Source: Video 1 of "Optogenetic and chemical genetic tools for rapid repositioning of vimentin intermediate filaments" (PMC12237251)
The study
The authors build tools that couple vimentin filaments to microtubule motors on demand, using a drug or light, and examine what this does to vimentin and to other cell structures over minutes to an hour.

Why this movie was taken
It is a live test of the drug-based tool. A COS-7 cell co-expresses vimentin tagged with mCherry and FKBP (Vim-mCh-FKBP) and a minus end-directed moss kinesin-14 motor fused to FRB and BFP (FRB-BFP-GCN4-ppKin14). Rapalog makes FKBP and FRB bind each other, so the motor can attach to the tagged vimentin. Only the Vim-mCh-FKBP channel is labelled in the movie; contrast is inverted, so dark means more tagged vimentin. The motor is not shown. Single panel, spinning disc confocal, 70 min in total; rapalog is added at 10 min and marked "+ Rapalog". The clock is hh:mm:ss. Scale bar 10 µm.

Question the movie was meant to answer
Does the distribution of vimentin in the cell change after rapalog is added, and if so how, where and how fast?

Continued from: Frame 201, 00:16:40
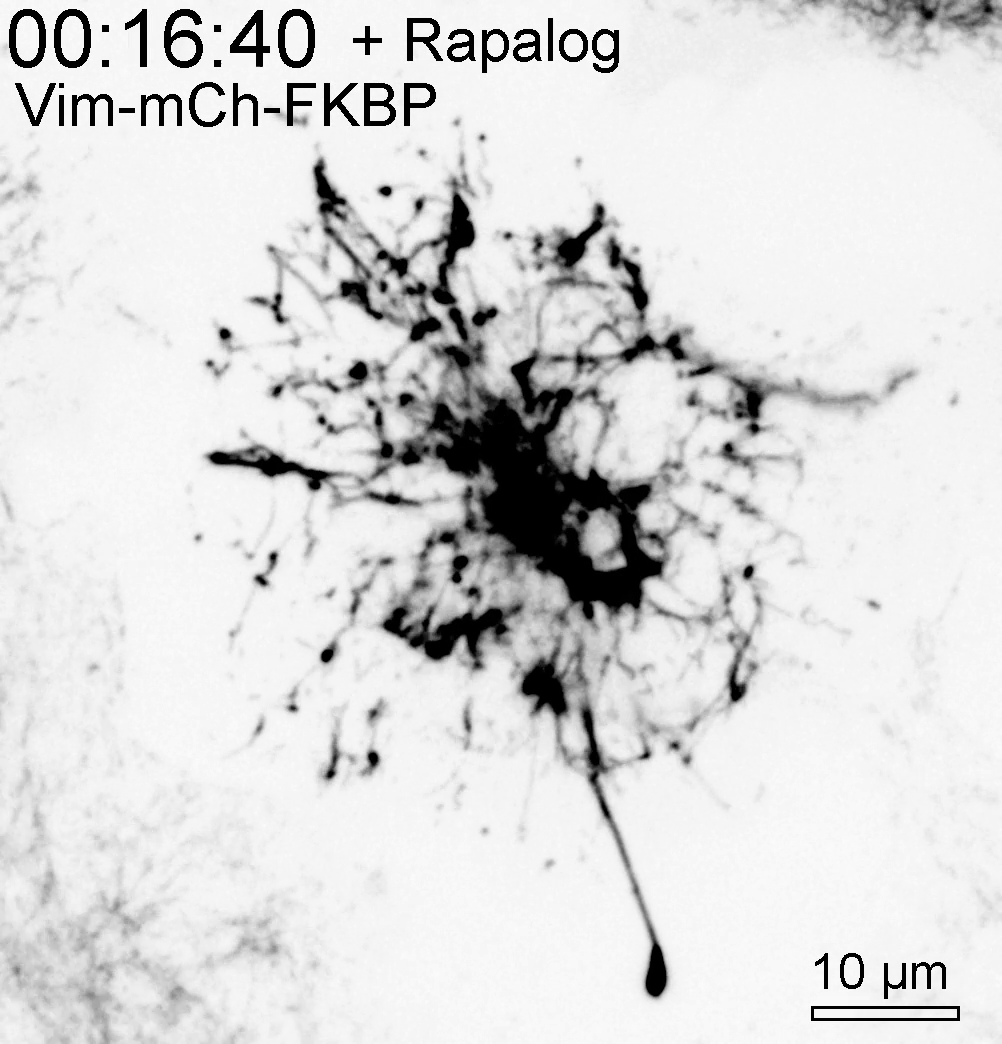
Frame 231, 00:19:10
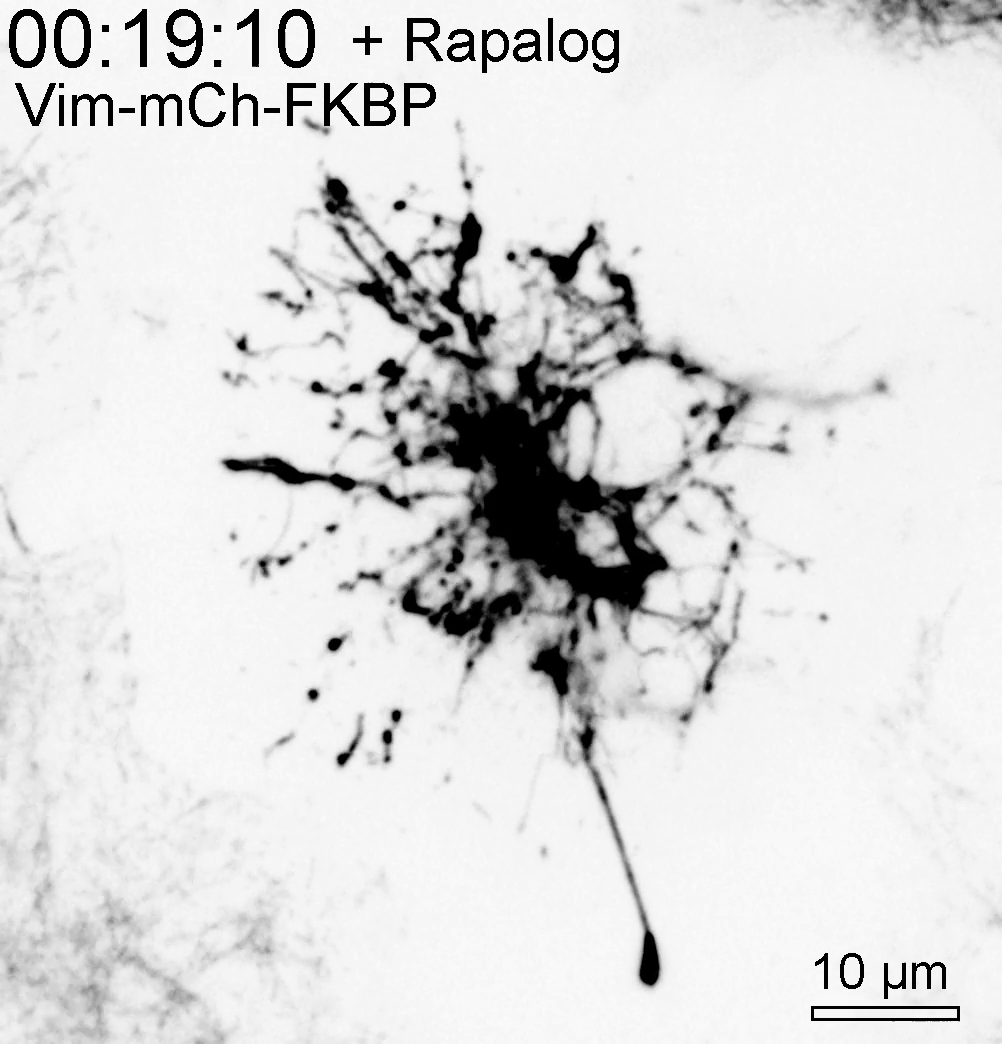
Kinesin-14 keeps drawing vimentin inward, but transport of the larger pieces is slowing. The aggregate near the bulb-tipped process moves about 1.6 µm in 150 s, roughly 11 nm/s or half its earlier speed, and the upper clumps move only about 1-1.5 µm. Load probably rises as pieces meet anchors, taut strands and an increasingly crowded hub; fewer engaged motors is another possibility.

Retraction nevertheless reaches all sectors. Vimentin in the right arm withdraws by another 2.5 µm, the lower-right filaments shift inward by about 2 µm, and the left rod, now a straighter beaded strand, advances about 1 µm. The bulb also moves about 1 µm as its process stays straight, supporting continued tension. Some lower-left knots now look isolated, yet they still move hubward, so they probably carry their own motors rather than being reeled in.

Vimentin clears from the large rounded area and skirts its edge, strengthening the idea of an obstacle. The cage's pale core persists, partly crossed by strands, so its contents may resist further closure.

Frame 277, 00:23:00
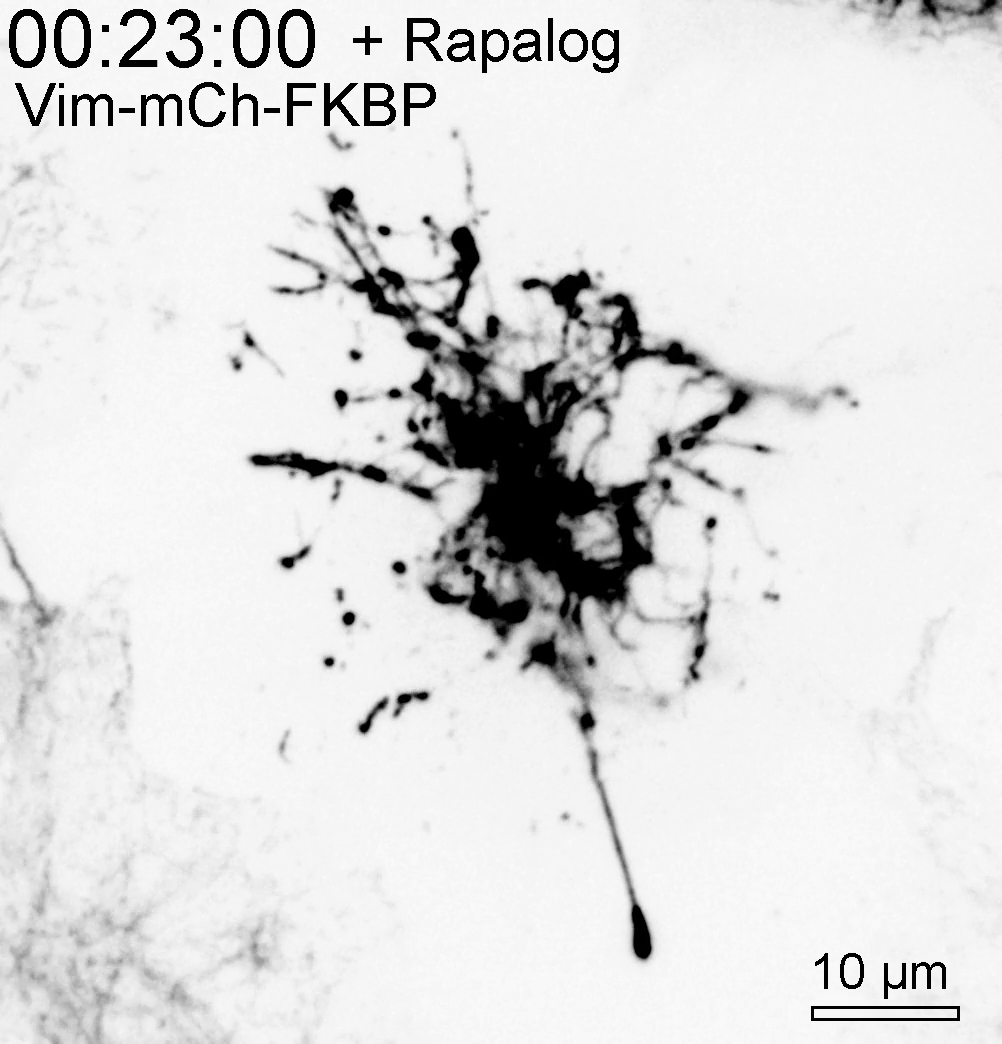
Kinesin-14 is still pulling vimentin inward, and the speeds now separate loose pieces from connected ones. Isolated lower-left knots travel about 2-2.5 µm in 230 s (roughly 10 nm/s), supporting the idea that they carry their own motors, and some line up into a short beaded chain. The upper-left clump and the aggregate near the bulb-tipped process, both joined to strands, cover under 1 µm, so tethering or crowding near the hub probably limits them more than motor supply does. The left rod, long resistant, advances nearly 2 µm, suggesting its anchoring has weakened.

Knots left of the hub merge into it, leaving cleared cytoplasm. The large rounded area narrows and turns irregular as strands push in, which weakens my rigid-obstacle reading: it may be deformable, or partly a gap in the network. The cage's pale core persists.

The bulb moves in almost 2 µm, further than the aggregate, so the process shortens slightly and bends. Its own motors or retraction of the cell process probably contribute, not just tension from the aggregate.

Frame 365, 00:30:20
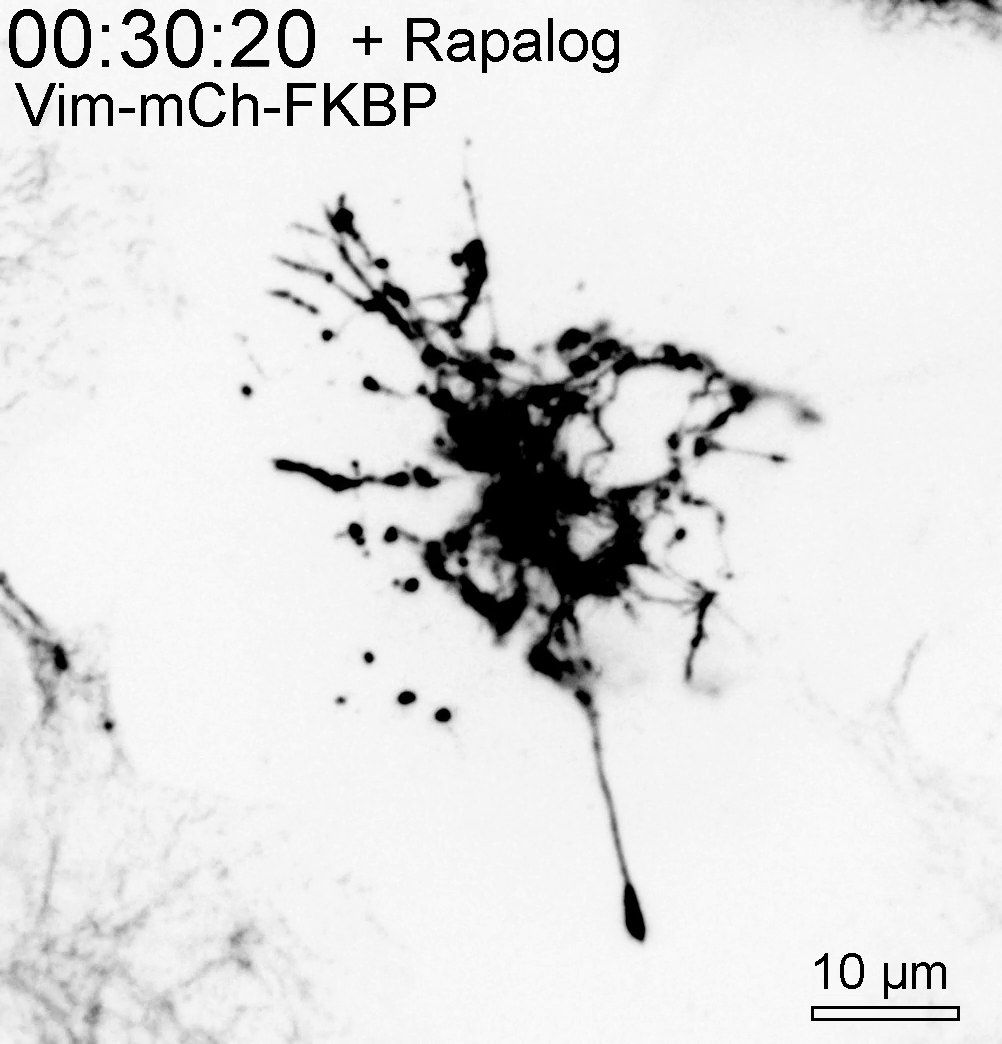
Kinesin-14 transport continues, fastest in pieces free of strands. Isolated knots left of and below the hub travel up to about 5-6 µm in 440 s (roughly 12 nm/s, little changed), while the left rod manages about 2 µm and the strand-linked upper-left clump about 1 µm. This strengthens the view that connections, rather than motor supply, limit those attached pieces. One knot moves mainly sideways, so pieces probably follow local microtubules that are not perfectly radial.

Free vimentin also compacts: the two short strands that had lined up as a chain round up separately, the trailing one within about 2 min and the leading one over about 6 min. The two bodies touch without fusing, so each strand probably coils or gathers its own beads once nothing holds it stretched.

The clumps above the hub draw in by about 3 µm although they are attached, so a connection need not stop a piece. The right arm retracts by roughly another 1.5 µm. The aggregate near the bulb-tipped process has nearly stalled, but process and bulb still advance about 1.5 µm toward it.

The large area reopens as strands move to its edge, reviving the obstacle reading I had weakened; the cage's core also persists.

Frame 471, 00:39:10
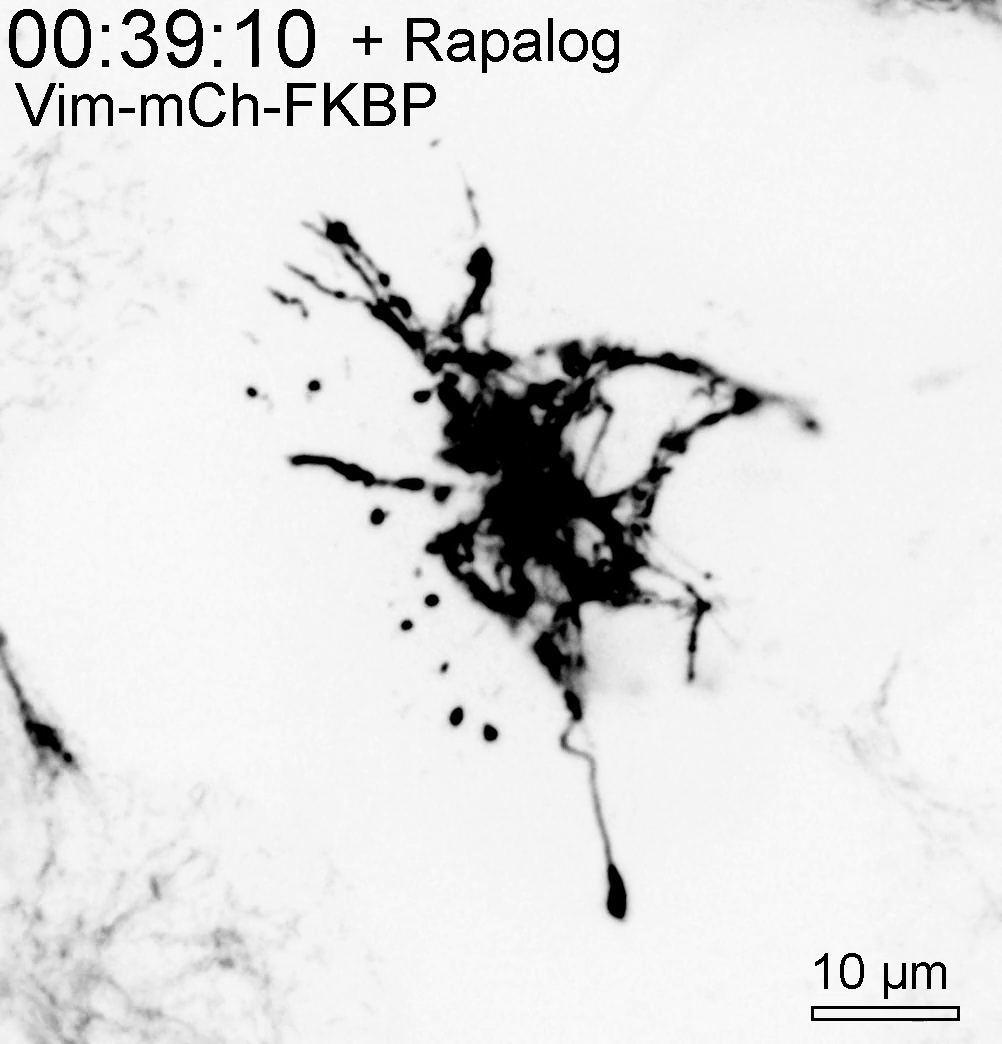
The vimentin collapse is nearing a mechanical limit: kinesin-14 still moves loose pieces, but attached bundles barely advance. Over 530 s the right-arm tip, the lower-right forked strand and the upper-left clump shift by less than about 1 µm, and the left rod by about 1 µm. Loose strands right of the hub gather into one taut cord, so pulling now straightens and bundles them around the large clear area. Vimentin fills in more of the cage's pale core.

Free knots slow to about 7 nm/s. One crosses 3.5 µm to the hub edge, but the lower-left pair travels as far mostly sideways, supporting non-radial microtubule tracks. The pair touches and parts again, so contact need not mean merging.

The bulb advances nearly 2 µm while the base aggregate hardly moves, and the process buckles near its base. Compression there argues against my earlier idea that tension from the hub pulls the bulb; its own motors or cell-process retraction probably drive it.

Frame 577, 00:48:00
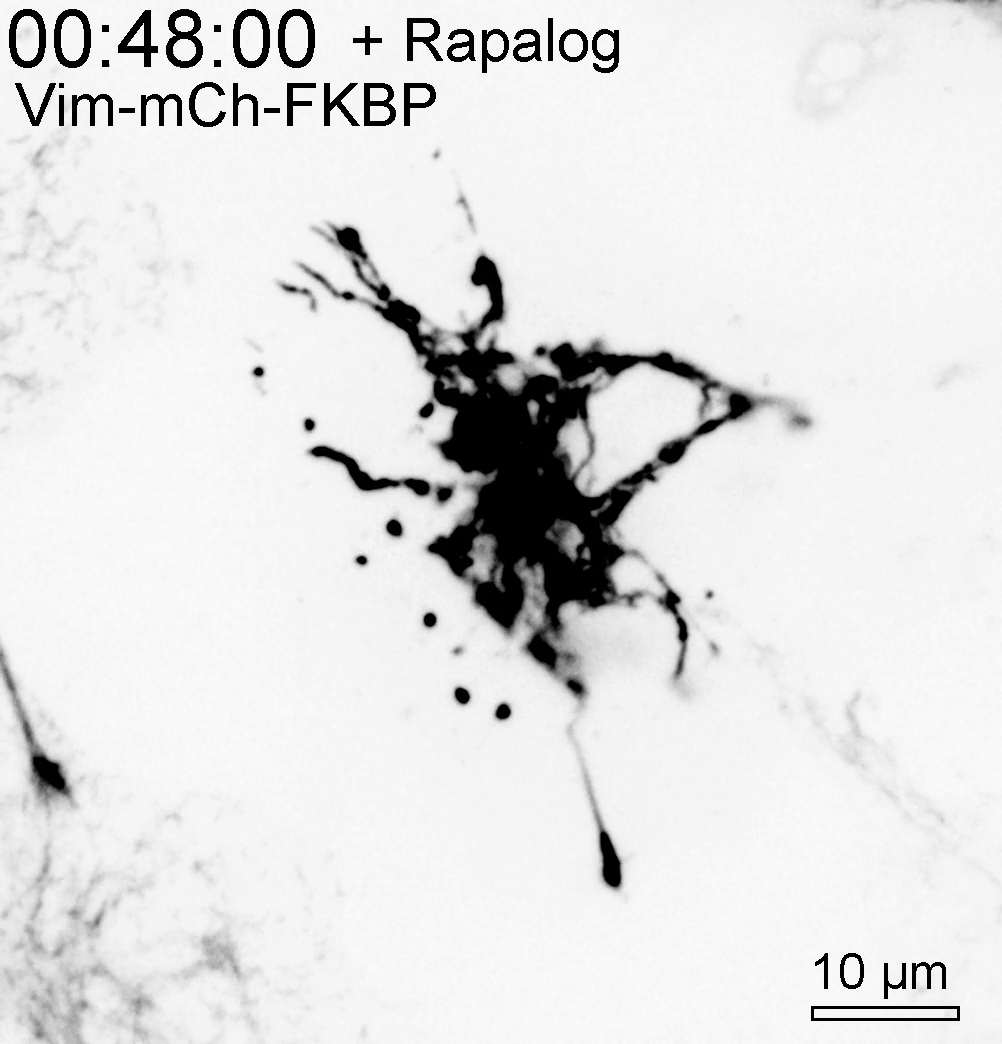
Kinesin-14 keeps rearranging the collapsed vimentin, so the "mechanical limit" in my last note was too strong: some attached strands still give way. At the lower right, the strand's junction moves about 2 µm hubward and bows into an arc, leaving small remnants near its former position, probably where anchors slipped or fine filaments broke. The left rod's outer tip advances about 1.5 µm while its inner end hardly moves, so the rod kinks. This suggests that motors along the rod push it against a held inner end.

The cord below the large clear area tightens while a thin strand within that area slackens, so tension differs between neighbouring paths.

Free knots move without consistently approaching the hub. One skirts it for roughly 5 µm, mostly in a faster run at about 20 nm/s, then stalls, so motors remain active and local microtubule orientation probably limits delivery.

The bulb advances about 2 µm. Its process straightens late, as its base moves inward, so hubward tension may contribute again.

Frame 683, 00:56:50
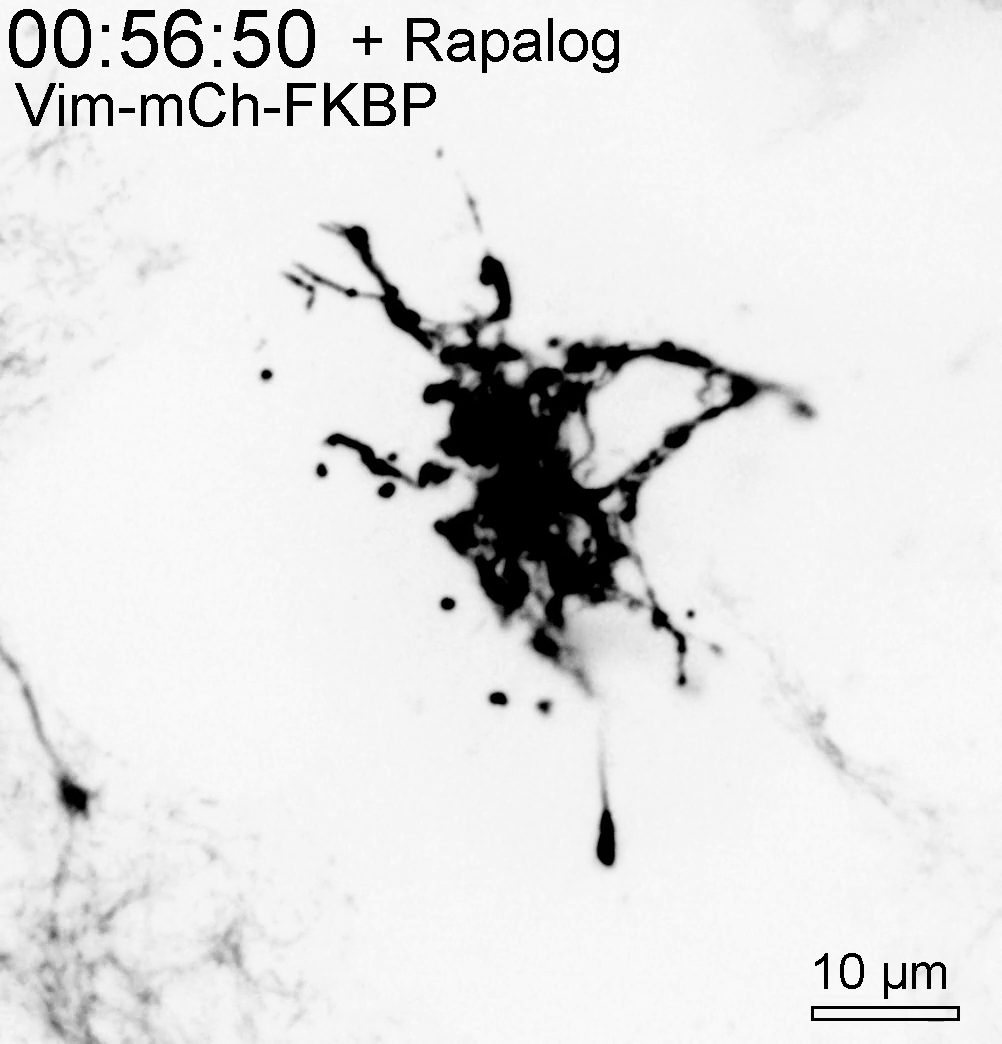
Kinesin-14 now mostly tightens and reroutes vimentin rather than gathering much more of it. The outer half of the bowed lower-right strand straightens within about 2-3 min while its tip stays near its place, probably because a surviving anchor holds it. A bend remains where the branches meet and becomes more angular later, so the strand as a whole is not one taut line to the hub. The upper-left strands close into a thicker bundle. The left rod's outer tip advances about another 1 µm as its inner segments compact against the hub, but the right arm does not retract further.

Small loose pieces remain mobile. A knot below the rod travels about 3 µm toward it in 90 s (roughly 30 nm/s), so active motors are still present. Another appears to pass the rod's outer tip by about 5 µm, then turns back about 2 µm. It may have switched between differently oriented microtubules, or competing outward motors may have acted on it.

The bulb advances about 1.5 µm although vimentin at its process base thins and fades. Unless that is defocus, hub tension becomes a weaker explanation than process retraction or local motors.

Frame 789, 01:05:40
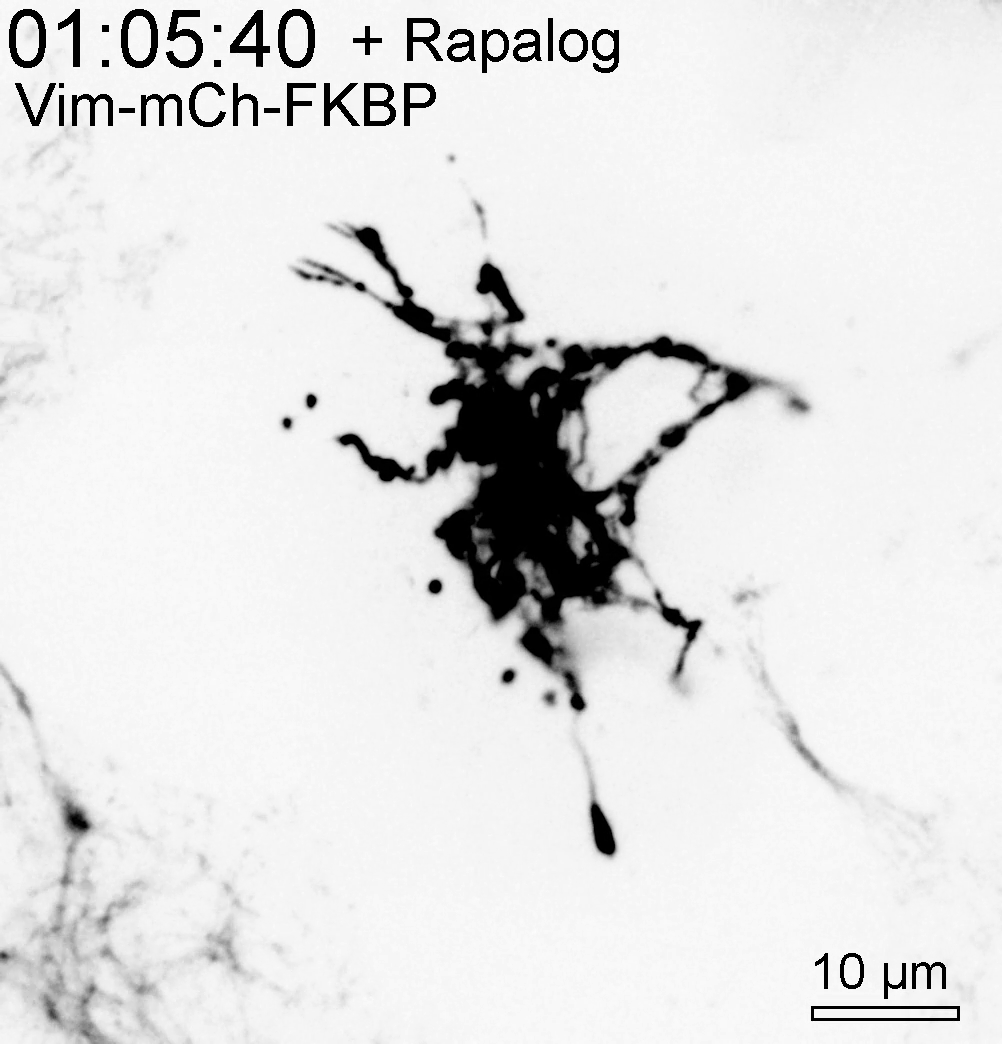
The collapse has reached a near-steady state: recruited kinesin-14 has little left to gather, and the hub, the strands framing the large clear area and the upper-left bundle barely change in 530 s. Neighbouring cells still hold fine, extended vimentin, so rapalog alone probably does not cause collapse, although their motor levels are not shown.

Small pieces keep moving. Near the left rod, one knot travels about 4-5 µm past the rod's tip, mostly sideways and ending about 2 µm farther from the hub, while another moves about 3.5 µm, mainly hubward and mostly in the last 4 min. Such different paths fit locally mixed microtubule polarity, or endogenous motors competing. Another knot docks onto the rod, and one at the lower right joins the strand there. That strand's bend sharpens into a sideways kink with its outer tip held, so the joining knot or local motors may be pushing it rather than the hub pulling it straight.

Vimentin at the bulb's process sharpens into a beaded strand ending in a knot, so its earlier fading was probably defocus. The process bends as the bulb advances under 1 µm, which still argues against strong hub tension.

